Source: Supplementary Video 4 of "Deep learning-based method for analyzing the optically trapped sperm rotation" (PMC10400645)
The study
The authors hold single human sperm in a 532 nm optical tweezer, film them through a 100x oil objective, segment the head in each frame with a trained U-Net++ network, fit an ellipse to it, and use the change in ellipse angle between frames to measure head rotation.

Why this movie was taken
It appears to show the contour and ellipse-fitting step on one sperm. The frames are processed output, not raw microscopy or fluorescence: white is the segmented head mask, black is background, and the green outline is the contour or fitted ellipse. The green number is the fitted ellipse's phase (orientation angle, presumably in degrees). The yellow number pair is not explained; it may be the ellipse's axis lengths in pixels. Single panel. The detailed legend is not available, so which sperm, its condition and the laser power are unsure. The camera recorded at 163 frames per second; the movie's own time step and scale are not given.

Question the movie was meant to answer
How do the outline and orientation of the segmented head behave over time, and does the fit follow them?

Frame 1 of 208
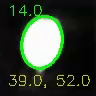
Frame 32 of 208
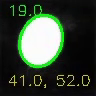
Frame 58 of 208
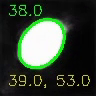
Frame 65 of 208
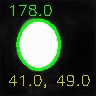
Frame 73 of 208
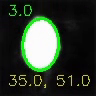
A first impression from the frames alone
Apparent head size follows the rocking angle by one measurement in all five cycles, tracing a one-way loop. Seen in the displayed numbers, with 178 unwrapped to -2: the tilt peaks in the measurements at frames 17, 49, 89, 137 and 177 (34, 46, 32, 30, 29). The axis product peaks exactly one measurement later each time, at frames 25, 57, 97, 145 and 185 (41x52, 39x53, 42x51, 41x54, 40x55). The cycle spacings vary (4, 5, 6, 5 measurements), yet the delay stays at one. By my hand calculation over 26 measurements, angle correlates at about +0.55 with the next size and size at about -0.56 with the next angle, so time order matters. Established knowledge: a trapped passive particle at equilibrium shows no net circulation in such a plane. Inference: the head follows a conical, non-reciprocal orbit in which in-plane tilt and focus height or roll are out of phase. This suggests active flagellar drive and goes beyond the earlier 'roll coupled to rocking' because it has a direction and holds throughout. The mask includes the halo, so size is probably partly a focus signal. Aliasing could reverse the apparent direction.

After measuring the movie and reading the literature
Trapped sperm head rocks and refocuses in turn
In one sperm held by a laser, side-to-side rocking and apparent head size, which largely reflects focus, rise and fall about a quarter-cycle apart, as expected for a three-dimensional wobble, but the movie is too sparsely sampled to tell which way round it goes and what drives it was not tested.

The tests that would settle cause and direction (full-rate data, an immotile trapped sperm, a focus calibration, more cells) cannot be run on these files. What follows concerns one sperm in one recording.

A sperm held by its head keeps beating. If the beat stayed in the image plane the head would only rock; if the tail also moves in depth, the head should rock and change focus out of step, tracing an orbit. The first reader saw such an orbit in the overlay numbers.

The numbers are right. Of 26 distinct images, the displayed size peaks one measurement after the tilt in 5 of 5 major cycles, and 24 of 25 steps turn the same way. Against surrogates that keep each signal's rhythm the evidence is moderate, p about 0.02-0.04. 'Exactly one measurement' is too strong: a smaller tilt peak at measurement 14 has no partner, and with other size measures the delay holds in 4 of 5 or 3 of 5 cycles. The sturdier statement is a shift of about a quarter-cycle.

The raw recording (Video 2) allows a check that uses the mask little, mainly to find the head centre. Tail angle agrees with the fitted angle (r=0.90). The tail's darkness, which fades out of focus, loops against tail angle, with none of 1000 surrogates as large. The fading follows the tilt peak in 4 of 5 major cycles, and also occurs at measurements 9 and 14. Other focus cues are weaker (p 0.07-0.09), the centroid shows nothing significant, and multiple tests were not corrected. I conclude that the cell's pose in three dimensions really changes. That the tail drives it is inference; the inactive sperm in Fig. 3a shows only steps, without a size signal.

The claim of direction fails. Fig. 2c labels measurements 1, 2, 4 and 7 as 0-300 ms, so the movie samples at roughly 33-100 ms, although the camera runs at 163 fps. The paper's trace of S2, read by eye, oscillates about as fast or faster. The cycle is probably an alias, and either sense fits plausible beat rates.

The paper analyses planar angle only and does not report this relation. The motion itself is expected: trapped human sperm roll and are said to precess, human sperm beat out of plane, and single-plane images do not settle direction. Left as new is only the phase relation between fitted angle and mask size in one cell: a genuine but ordinary new case.

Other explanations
1. Segmentation artefact, mask area depending on orientation (about 4%): predicts a simultaneous relation; that is 0.08-0.10, and the tail measures loop as well. 
2. Chance alignment of two rhythmic signals (about 7%): p=0.02-0.04 for angle and size, uncorrected; 0 of 1000 and 0 of 4000 for tail angle against tail darkness. 
3. Pure roll of a flat head without height or pitch change (about 10%): the interior pattern does change; roll alone does not explain the fading tail. 
4. Laser torque or passive motion (about 9%): not tested, no immotile movie. Fig. 3a for inactive S0 shows stepwise changes of about 5-35 deg rather than fast rocking, which favours the tail but contains no size signal. 
5. The reader's one-way direction as a physical direction: not established. At 100 ms per step the same sense fits about 12 or 22 Hz and the reversed sense 8 or 18 Hz. Because aliasing cannot by itself create a fixed phase relation, the loop is kept and its direction dropped.

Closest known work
Nearest: PMC9790903 (opened, passages read). Same: optically trapped human sperm, in-plane rotation combined with a defocus cue; reports longitudinal rolling (about 7-8 Hz) and 'precession of the rolling axis around the optical trap center'. Differs: no angle-size loop or lag measured; filmed at 90-200 fps with chirality assigned. What is left as new: only the phase relation between fitted angle and mask size, in one cell. 
Also opened in passages: PMC10729817, human sperm precess and single-plane images cannot settle direction; PMC8249298, non-planar beat and one-way rolling at 7.8 turns/s in free human sperm; PMC11809349, simulated precession from a helical beat; PMC6023239, roll coordinated with Z excursions, tethered sperm pivot. 
Abstract only: PMC3926395, rotational dynamics of trapped human sperm.

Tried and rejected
Orientation-dependent mask area: rejected by near-zero simultaneous correlation and by the tail measures. Centroid as loop partner: vertical area -0.01, p=0.95; horizontal p=0.29. Image registration of Video 1 to Video 2 failed (best r about 0.2); matching was by eye. Automatic tail tracking misplaces some measurements, for example 6 and 13, which affects the tail net-turn count. Searches on nutation, tethered 3D beats, trapped-sperm tracking and broken detailed balance gave no angle-size loop in sperm. Not run, not possible here: full-rate flux, immotile control, z-stack calibration.

